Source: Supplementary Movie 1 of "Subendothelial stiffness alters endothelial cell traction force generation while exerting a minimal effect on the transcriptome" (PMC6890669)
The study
The authors grow human endothelial cells as confluent monolayers on soft or stiff collagen I-coated polyacrylamide gels, and compare the forces they exert on the gel, their protein phosphorylation and their gene expression. They also test added recombinant TGF-β2, a secreted cytokine.

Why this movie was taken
It is traction force microscopy of primary human umbilical vein endothelial cells (HUVEC) on soft 3 kPa gels. The cells themselves are not shown; all panels are computed maps. Top row: vehicle control. Bottom row: 1 ng/mL TGF-β2. Left: gel deformation magnitude, measured from fluorescent beads in the gel against a cell-free reference (black to pale yellow, 0 to 0.25 µm). Right: traction stress magnitude calculated from the deformation (dark purple to yellow, 0 to 200 Pa). The brightest colour may be saturated. The printed clock, time after adding vehicle or TGF-β2, runs from 24.00 to 27.17 h. With 39 frames this suggests about 5 min per frame, although the methods state 10 min. Scale bar 20 µm.

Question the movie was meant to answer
Does TGF-β2 treatment affect the size, pattern or change over time of the deformations and traction stresses under a HUVEC monolayer on a soft gel?

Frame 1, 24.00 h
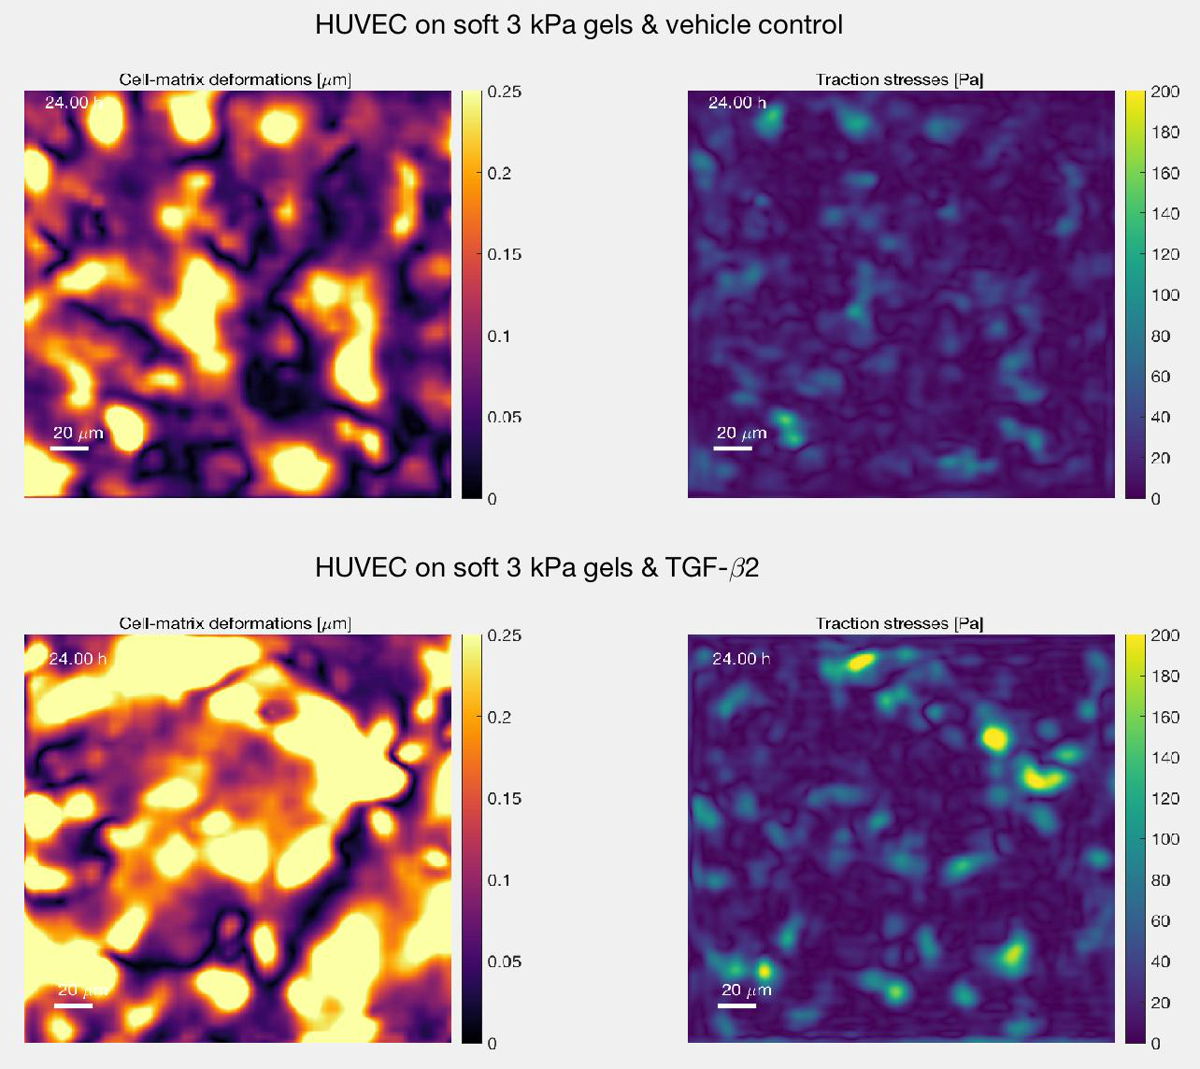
Each HUVEC in these confluent monolayers pulls on its collagen-coated gel through integrin-based adhesions, using actomyosin bundles powered by myosin II, while cadherin junctions pass part of that tension to its neighbours. The soft gel yields where cells pull, so its deformation reports their contractility. Endothelial cells generally pull less on soft substrates. TGF-β2 binds a receptor kinase complex that signals through SMAD2/3, and in other work it also engages Rho/ROCK and raises contractile and adhesion gene expression; the movie tests whether this changes the forces on a soft gel.

After 24 h, the control monolayer pulls weakly at scattered sites: deformation exceeds 0.25 µm only in separate patches, with little-strained gel between them, and most stresses stay below about 100 Pa. The TGF-β2 monolayer already pulls harder. Its deformations merge into areas tens of micrometres wide, and a few compact foci reach 200 Pa or more, so their true peaks are hidden. Those foci, smaller than a spread HUVEC, are probably clusters of adhesions; the broader deformation partly reflects strain spreading elastically through the gel.

The difference fits a day of cytokine-driven contractile reinforcement, but with one field each and no pre-treatment map, field-to-field variation could contribute.

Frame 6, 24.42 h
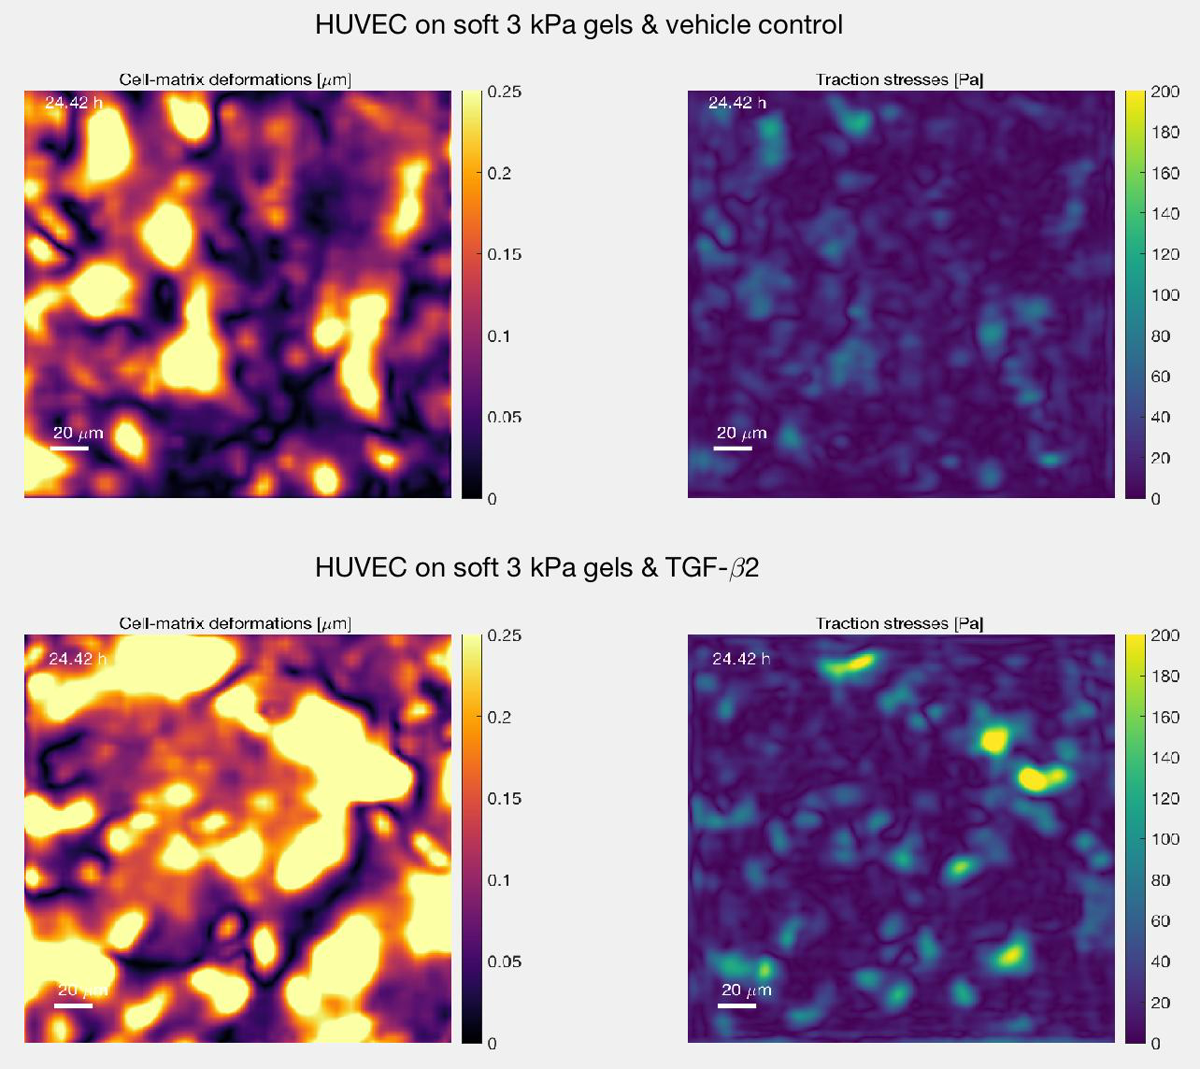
The control monolayer keeps redistributing its weak pull, while the TGF-β2 monolayer holds its strongest pull in place. Over 25 minutes the control cells strengthen two sites left of centre, where deformation grows past 0.25 µm within about 10 minutes and then stays high. They also let go elsewhere: a broad patch near the lower edge breaks up after 24.17 h, leaving a small remnant, and the paired traction focus at lower left drops from about 145 to about 90 Pa. A focus near the top surges to about 160 Pa at 24.17 h and eases to about 120 Pa, so single control sites can briefly pull hard. Because the gel is elastic, it recoils when cells release it. This pace fits adhesion turnover and local myosin activation, or cells shifting position, which these maps cannot separate.

Under TGF-β2, the strongest foci stay within a few micrometres of where they were. The two at upper right remain saturated; the lower one more than doubles in area, so its cells are probably recruiting more adhesion or myosin around an existing anchor. Weaker sites do fluctuate, so the layer is not frozen. The cytokine has probably favoured longer-lived, reinforced adhesions, although saturation hides changes in the strongest areas.

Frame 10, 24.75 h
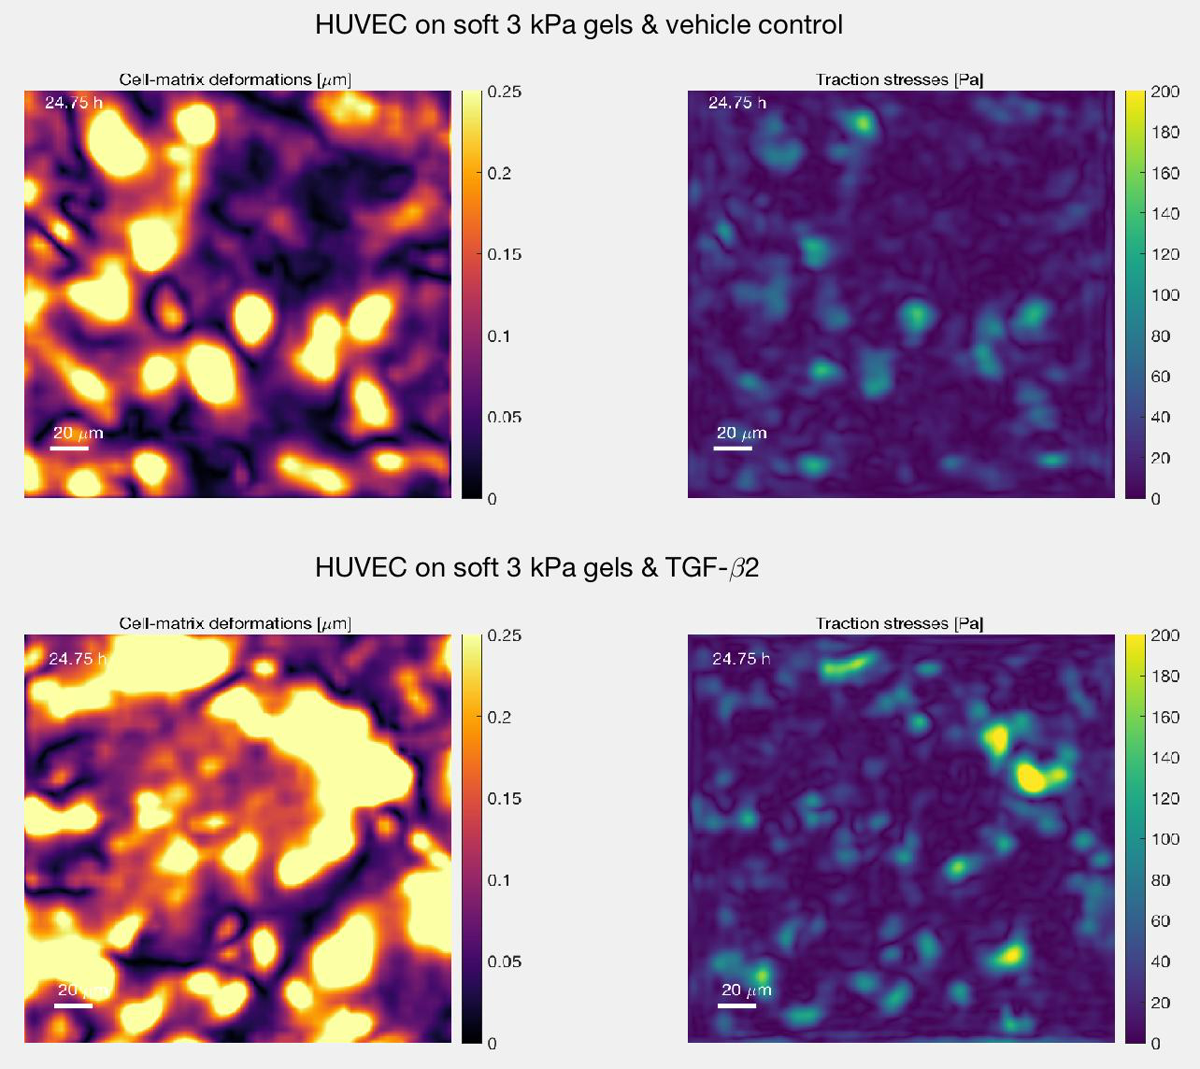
The control cells build and drop small contractile sites within minutes, while the TGF-β2 cells keep most of their load on existing ones. In the control layer, a new site near the centre is barely raised at 24.50 h, passes 0.25 µm about 10 minutes later, and reaches about 140 Pa in traction. The focus near the top climbs again to about 160 Pa. Nearby, a large strained area left of centre splits in two, a strong site above it shifts by about 10 µm, and the patch at upper right relaxes. Cells are probably assembling new adhesions and myosin bundles as others disengage, though cell movement would look similar. Control tractions are now more focal, but still unsaturated.

Under TGF-β2, the two strongest foci at upper right and the one at lower right persist nearly in place. The elongated focus near the top weakens out of saturation and some weak central strain fades, so reinforcement stabilises sites without fixing their force.

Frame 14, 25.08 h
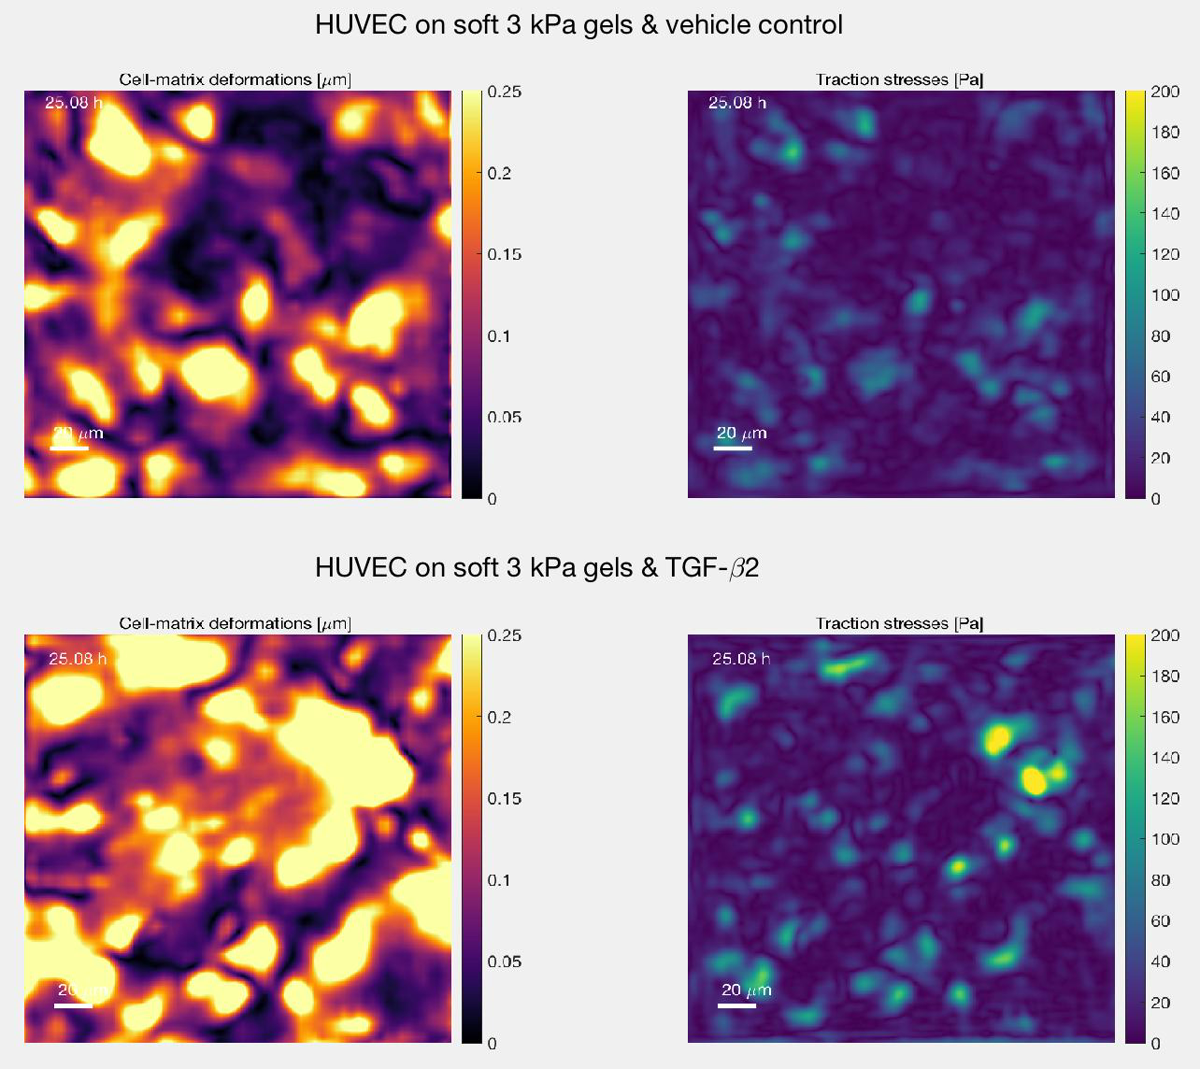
The control cells briefly pull their hardest, then begin to unload. Foci near the top and at the centre reach about 165 to 170 Pa at 24.83 to 24.92 h, when traction averaged over the field also peaks, and both fall to about 120 Pa by 25.08 h. Release is clearest on the left: the strong site left of centre shrinks over 20 minutes, and the strained patch below it thins to a faint band. An elastic gel recoils almost at once, so this pace is probably set by the cells, through falling myosin activity or adhesions disengaging one after another. Pulling continues elsewhere. Traction at one upper-left site rises from about 80 to 140 Pa, and the strained area right of centre enlarges, so load is partly redistributed, though cell movement remains possible.

Under TGF-β2, the two dominant foci at upper right remain saturated and in place, consistent with sustained contractility at reinforced adhesions. That stability is not general: the lower-right focus falls from about 200 Pa to roughly 155 Pa, while a small site below the dominant pair strengthens from about 115 to 170 Pa. The broad deformation also separates at two weak bridges, where local pull has probably eased or opposing pulls now cancel.

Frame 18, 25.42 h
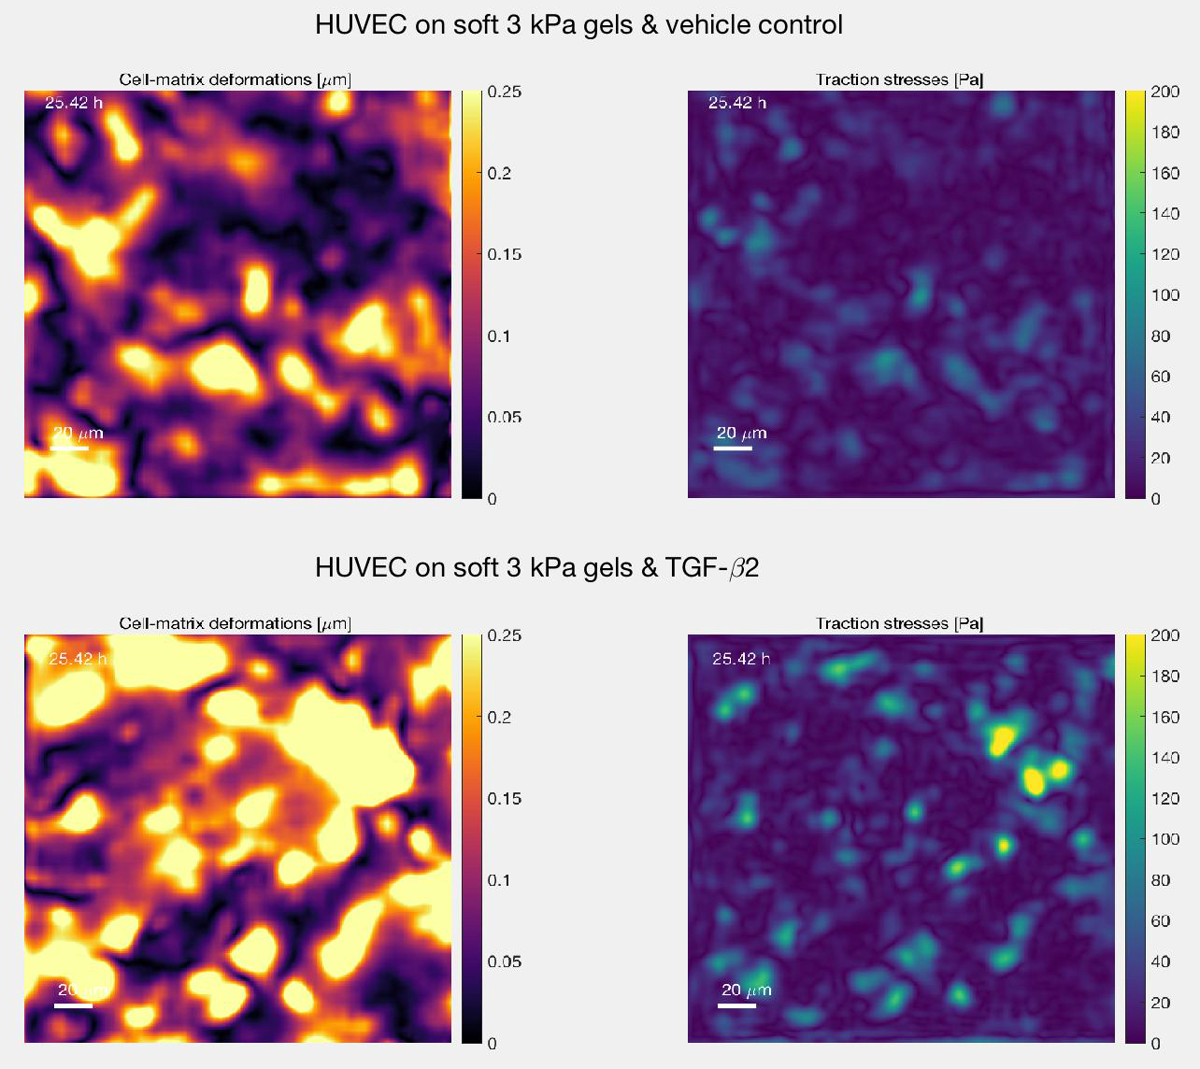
The control monolayer loosens its hold on the gel further, now across much of the field. The large upper-left strained area holds for about 15 minutes, then collapses to a narrow remnant within the last 5, while the lower-left site fades more gradually. Traction peaks fall from about 140 Pa to 100 Pa or less. Net myosin activity or adhesion engagement has probably dropped, with an abrupt detachment possible at upper left; a slight bead-focus change could also lower many peaks together. Some pull persists or recovers: two left-hand sites join into a V-shaped strained area, and the central site dips at 25.25 h, then regains strain.

Under TGF-β2, the two dominant foci remain saturated, and the smaller one beside them, already near 190 Pa, reaches saturation. The site below the pair also climbs, from about 165 to about 195 Pa. The cells are probably strengthening adhesions next to already loaded ones. A new focus near the centre rises from about 35 to 140 Pa, while the lower-right and top foci weaken, so high overall force still coexists with local turnover.

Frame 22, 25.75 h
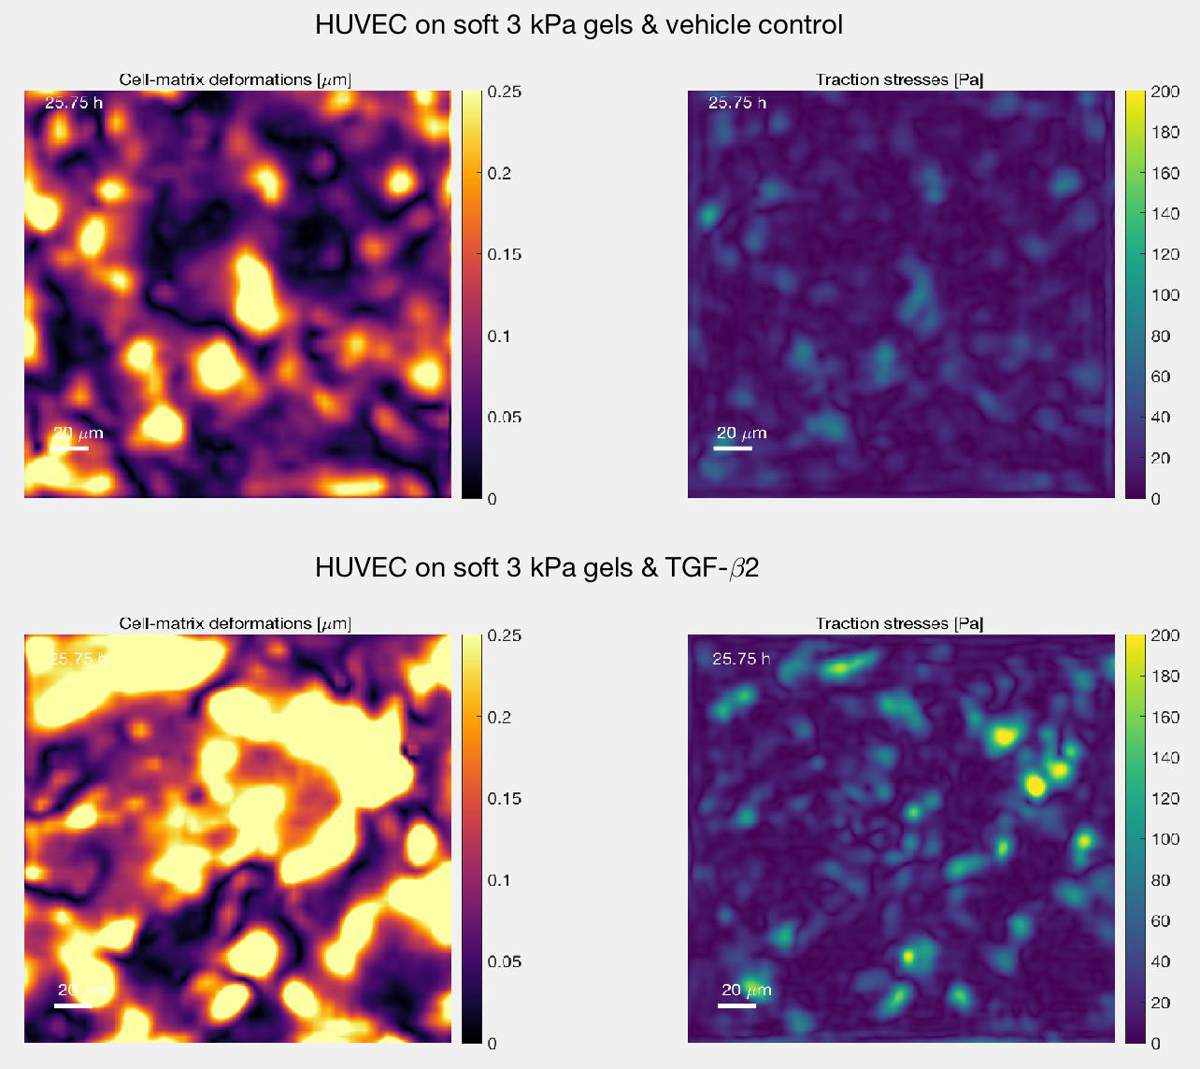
The control cells shift their weak pull to other sites rather than adding to it. The V-shaped strained area at left breaks into separate spots within about 5 minutes, and the site right of centre fades over 20 minutes. Meanwhile a lower-left site grows steadily from faint to above 0.25 µm, and the central site lengthens to about three times its area. Opposite trends in one field argue that cells are regulating adhesions and myosin locally, and that bead focus alone does not explain these changes. Traction peaks stay near or below about 115 Pa.

The TGF-β2 cells spread load to more sites while keeping the dominant foci in place and saturated, although the lower one shrinks by about a third. A lower-centre focus climbs from about 115 to near 200 Pa within 10 minutes, one near the right edge strengthens from about 130 to 185 Pa, and the top focus recovers at its old position, probably by re-tensioning surviving adhesions. The broad area reconnects across both weak bridges, and central strained patches enlarge until they nearly close an arc with it. The less deformed gel inside may be weakly pulled or balanced between opposing pulls.

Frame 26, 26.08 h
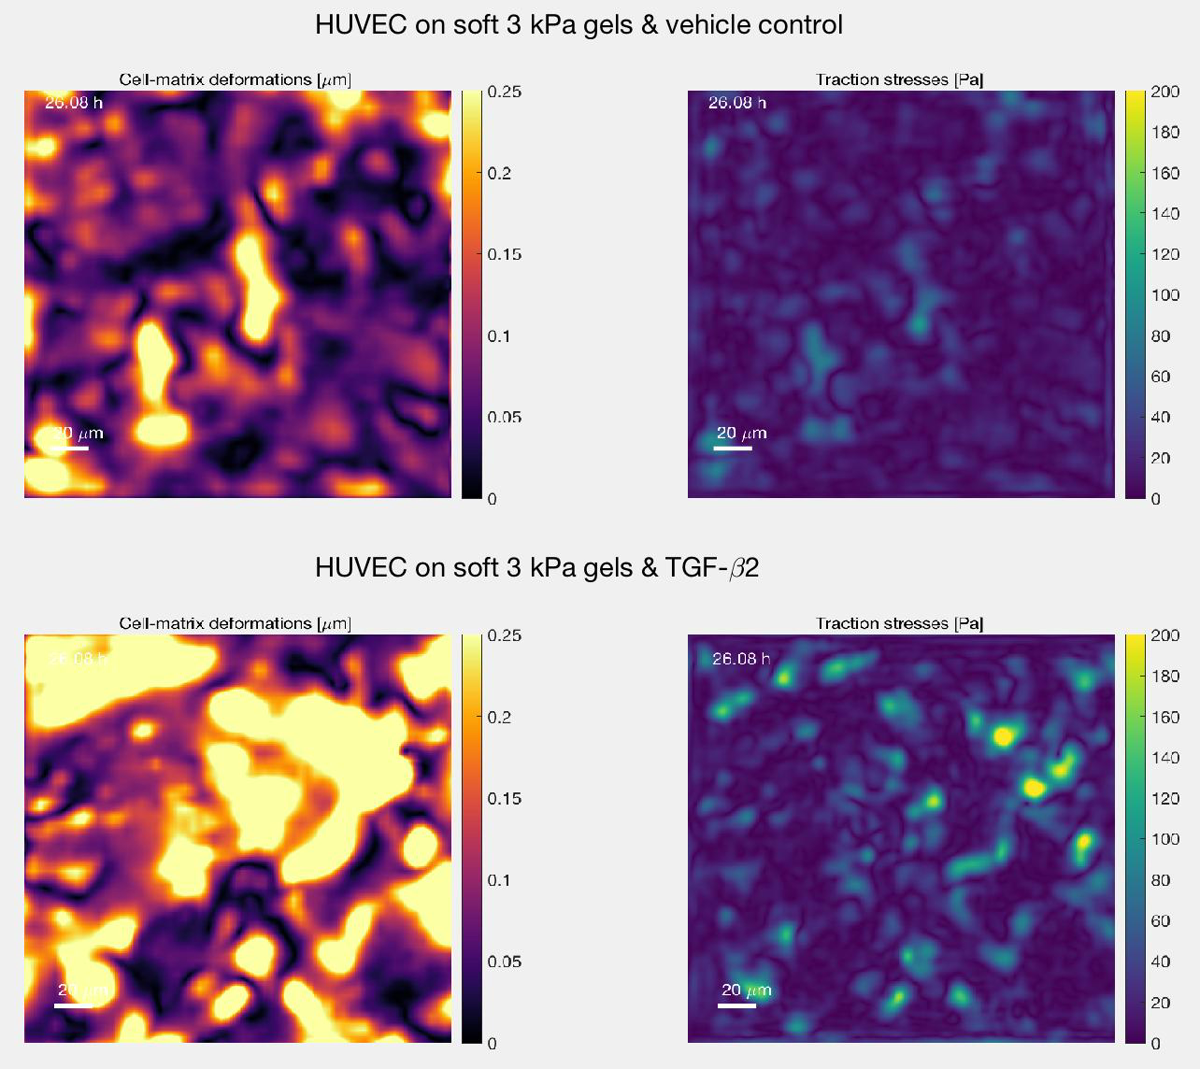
The control cells concentrate their remaining weak pull into two elongated areas while releasing most other sites. The lower-left site lengthens until it joins the strained patch below it, and the central site stays above 0.25 µm. The strong site between them shrinks over about 15 minutes, then drops within the last 5, and upper-left and right-hand sites relax. A small focus above centre briefly reaches roughly 150 Pa at 25.92 h, then falls to about 60 Pa within 10 minutes. Neighbouring adhesions probably lose tension as others take it up, although cells stretching or moving could reshape the strain too.

The TGF-β2 cells again keep the dominant upper-right foci saturated and in place, but trade load among weaker sites. The lower-centre focus falls from near 200 to about 130 Pa, so its rise was transient, while a new upper-left focus climbs from about 100 to roughly 170 Pa. The central focus strengthens to about 175 Pa and shifts about 10 µm, as strained gel around it fuses into a broader area. Fresh adhesion engagement or cell movement could explain that shift.

